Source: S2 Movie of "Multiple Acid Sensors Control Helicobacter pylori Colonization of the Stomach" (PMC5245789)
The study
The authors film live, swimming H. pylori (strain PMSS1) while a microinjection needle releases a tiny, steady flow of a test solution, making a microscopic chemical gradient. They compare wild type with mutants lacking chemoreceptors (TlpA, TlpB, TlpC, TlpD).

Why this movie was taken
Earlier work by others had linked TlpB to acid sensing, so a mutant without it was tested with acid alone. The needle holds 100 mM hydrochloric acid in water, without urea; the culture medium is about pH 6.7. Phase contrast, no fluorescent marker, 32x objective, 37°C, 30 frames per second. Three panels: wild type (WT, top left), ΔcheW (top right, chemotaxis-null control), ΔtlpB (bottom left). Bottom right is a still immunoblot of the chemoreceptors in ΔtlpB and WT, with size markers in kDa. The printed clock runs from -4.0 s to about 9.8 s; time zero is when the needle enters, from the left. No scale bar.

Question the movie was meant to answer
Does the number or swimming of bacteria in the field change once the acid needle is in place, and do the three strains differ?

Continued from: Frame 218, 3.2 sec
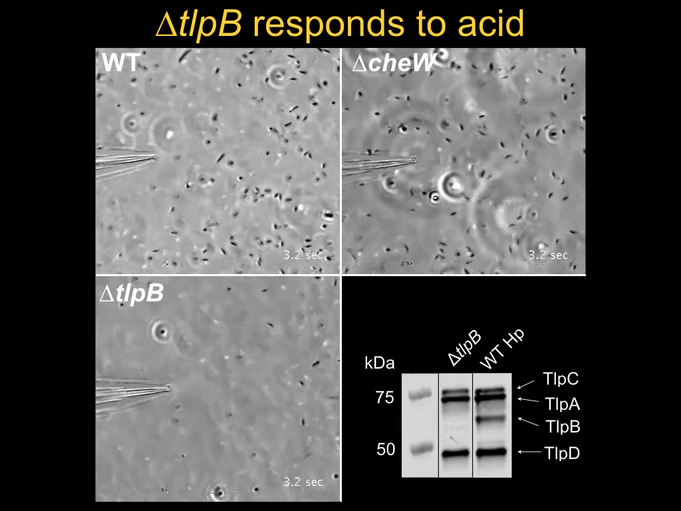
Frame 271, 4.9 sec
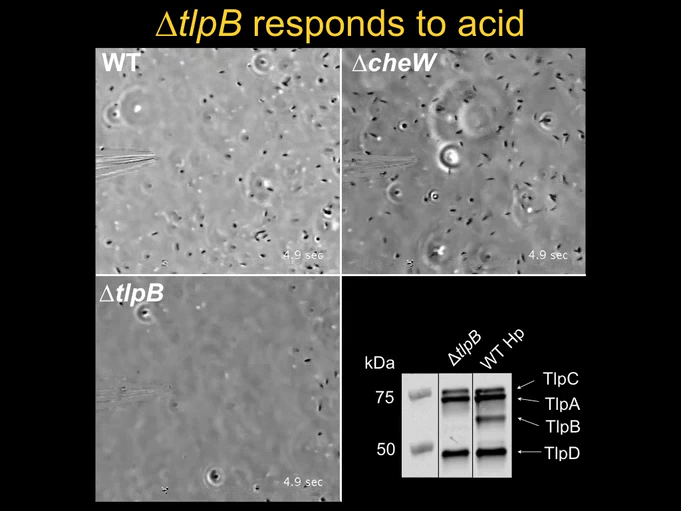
The ΔtlpB cells complete their escape over these 1.7 s, so acid avoidance is strong without TlpB. The dozen or so scattered rods left at 3.2 s give way to an almost empty field, and nearly all the clear rods now lie at the far edge, about 80-110 µm from the tip. The gradient is probably shallower there, so reversals may no longer bias their swimming as strongly; these cells still swim at about 40 µm/s. Both ringed particles drift partly toward the needle's side, so outflow is not pushing the cells away.

Wild-type cells now show the same response more plainly: they drift outward at about 6 µm/s around 3-4 s, and their sparse zone widens to roughly 40 µm ahead of the tip, while many remain beyond. Those still within 50 µm move at only about 10 µm/s, half the speed of cells beyond 70 µm. Their weaker clearing need not mean that TlpB dampens avoidance, because the needles may deliver acid at different rates.

ΔcheW cells stay numerous and fast, with some passing right beside the needle. Its outline fades in this panel too, so fading alone cannot explain the loss of ΔtlpB cells.

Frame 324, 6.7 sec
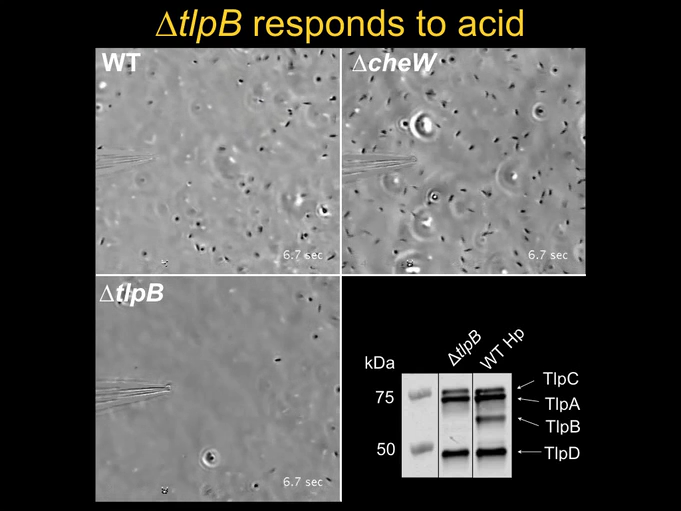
The ΔtlpB cells stay out of the acid rather than returning, so their avoidance is sustained. The nearest clear rod is still roughly 70 µm from the tip and the few others lie along the far side, although the needle is back in sharp focus; an empty needle plane is therefore hard to blame on focus. The nearest rod is not a swimmer probing inward: it creeps toward the tip at about 9 µm/s, close to the speed of drifting debris. Cells at the far edge still swim at about 40 µm/s but were not seen to run within about 70 µm of the tip. *H. pylori* lacks the CheR/CheB methylation system that *E. coli* uses to adapt (PMC11634455), but a steep, maintained gradient could suffice to keep them out.

Wild-type cells thin further, notably below the needle, leaving a sparse zone about 40 µm deep around the tip. About half of the few left within 50 µm hardly move.

ΔcheW cells remain numerous and keep rearranging at undiminished speed, with some passing within about 20-25 µm of the tip. Their large particle drifts partly toward the needle's side and the ringed ΔtlpB particle moves mainly sideways, so outflow still cannot explain the clearing.

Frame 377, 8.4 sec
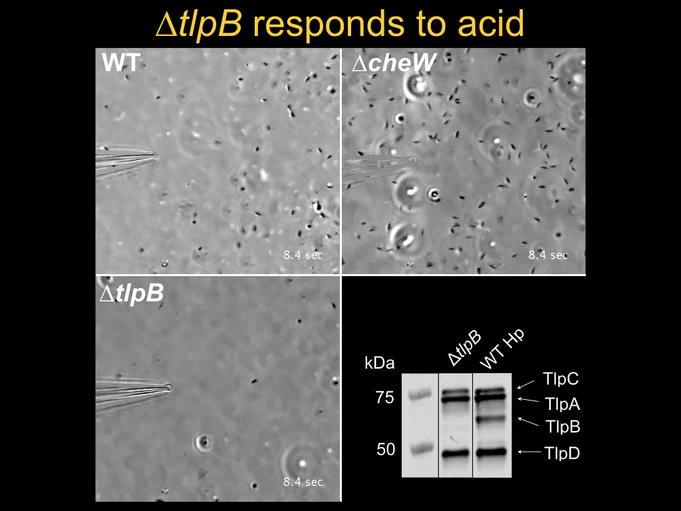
The ΔtlpB cells continue to shun the acid: the space around the tip stays almost empty for another 1.7 s. One clear rod now lies about 57 µm away, but it is the same cell that was 75 µm away earlier, still creeping inward at about 9 µm/s. It is probably a weak or non-swimming cell carried by the flow, and it shows that drift can bring bodies toward the tip while active swimmers stay out.

Wild-type cells thin a little more below the needle, while many persist beyond roughly 40-45 µm. Their avoidance is sustained too, just less complete. The cells left in view have slowed again, to little more than 10 µm/s, and many now look like round dots rather than rods, so they may be turning end-on or losing speed.

ΔcheW cells remain abundant and keep exchanging places at about 45 µm/s, although clear rods are few within about 20-25 µm ahead of their tip. A small gap without signalling could reflect chance, optics or acid damage, so only the larger clearings support sensing. The ringed ΔtlpB particle moves closer to its tip, still arguing against outward flow.

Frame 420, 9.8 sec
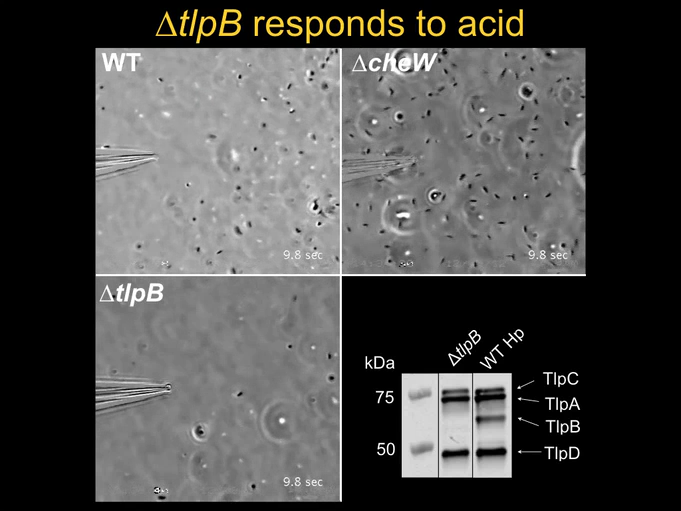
The ΔtlpB cells stay away from the acid for another 1.4 s, so *H. pylori* can sustain avoidance without TlpB. The one clear rod about 47 µm from the tip is the same slowly creeping cell, and no group follows it. A haloed particle drifts some 30 µm meanwhile, mainly sideways but ending more than 20 µm nearer the tip, so cells are remaining scarce despite local flow that would carry them inward.

Wild-type cells also keep their sparser zone, with a stray about 30 µm from the tip and many cells farther out, mostly slow and dot-like.

ΔcheW cells stay abundant and motile, reaching the needle's flanks and within about 15 µm of its tip. Few clear rods enter the 25-30 µm straight ahead, though: on average fewer than one at a time, against two to four before the needle came. Some local acid damage therefore remains possible alongside chance or optics. The case for sensing rests on overall cell loss and cleared flanks, not gap depth alone. TlpA, TlpC or TlpD, signalling through CheW, probably suffices; other work has linked acid sensing to TlpD and, more weakly, TlpA as well as TlpB (PMC8406319).

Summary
*H. pylori* swims with polar flagella. Its receptors act through CheW and CheA to control flagellar reversals, so cells can drift away from harmful conditions. From -4.0 s to needle entry, all three strains swam throughout their fields; losses in the last half second were glare, because cells reappeared within about 0.1 s. Between about 0.2 and 1.4 s after entry, wild-type cells reversed about four times as often (roughly 0.2 to 0.8 per second) and ΔtlpB cells nearly twice as often (about 1 to almost 2 per second), while ΔcheW cells kept their smooth arcs. ΔtlpB cells then drifted outward at about 7-16 µm/s from roughly 0.5 to 2.6 s, had clearly thinned by 3.2 s and left the field almost empty by 4.9 s. Wild-type cells slowed, drifted outward mainly after 2.6 s and showed an obvious sparse zone by 4.9 s that lasted to 9.8 s. ΔcheW cells stayed numerous and motile, so acid or the needle alone did not empty the field. The delay of seconds suits swimming biased by repeated reversals. Since the blot shows TlpA, TlpC and TlpD still present in ΔtlpB, one or more of these probably senses acid, or an effect of it, and signals through CheW.

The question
Yes. Cell number falls after the acid needle enters in wild type and ΔtlpB, but not in ΔcheW. From before the needle to 9.8 s, clear rods in view fall from about 95 to fewer than 10 in ΔtlpB and from about 130 to 45 in wild type, but stay near 80 in ΔcheW. Swimming changes too: reversals rise within the first second in wild type and ΔtlpB only, and wild-type speed falls from about 30 to little more than 10 µm/s, while ΔcheW holds about 45 µm/s. The movie clearly answers that TlpB is not required for acid avoidance, and 0.9 s, 3.2 s and 4.9 s show how it develops. One field per strain cannot rank response strength or show which remaining receptor is responsible. In the study's companion movie with the same acid, cells lacking both TlpA and TlpD largely stay in view while wild type clears, so those two are the likeliest sensors.

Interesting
1. ΔtlpB cells clear sooner and more completely than wild type (0.9-9.8 s), and even before acid they reverse about five times as often. Other work also finds ΔtlpB reversal-biased (PMC11237671), so TlpB may dampen CheA and with it avoidance, or the needles might deliver different amounts of acid. Confidence is moderate for the baseline difference and low for its link to clearing. Replicates with a pH-sensitive dye to measure each gradient, plus a *tlpB*-complemented strain, would test this.

2. Wild-type cells that stay in view slow down, most strongly within 50 µm of the tip, and many look like round dots by 9.8 s, whereas ΔcheW cells remain fast rods. Wild type also turns dot-like in the companion acid movie, but cells lacking TlpA and TlpD do not, so the change probably needs signalling. Cells may be swimming up or down, seen end-on, or held in the slower clockwise swimming mode; direct weakening of the motors by acid is not excluded. The appearance is clear, but its cause is uncertain. Three-dimensional tracking would separate these.

3. ΔcheW cells reach the needle's flanks yet average fewer than one rod in the 25-30 µm straight ahead of the tip near the end, against two to four before the needle came. Strong acid may slow motors or harm cells there without receptor signalling, but chance or optics could also explain it. Confidence is low. Mapping ΔcheW swimming speed and cytoplasmic pH against distance, with a needle of medium alone as control, would test it.

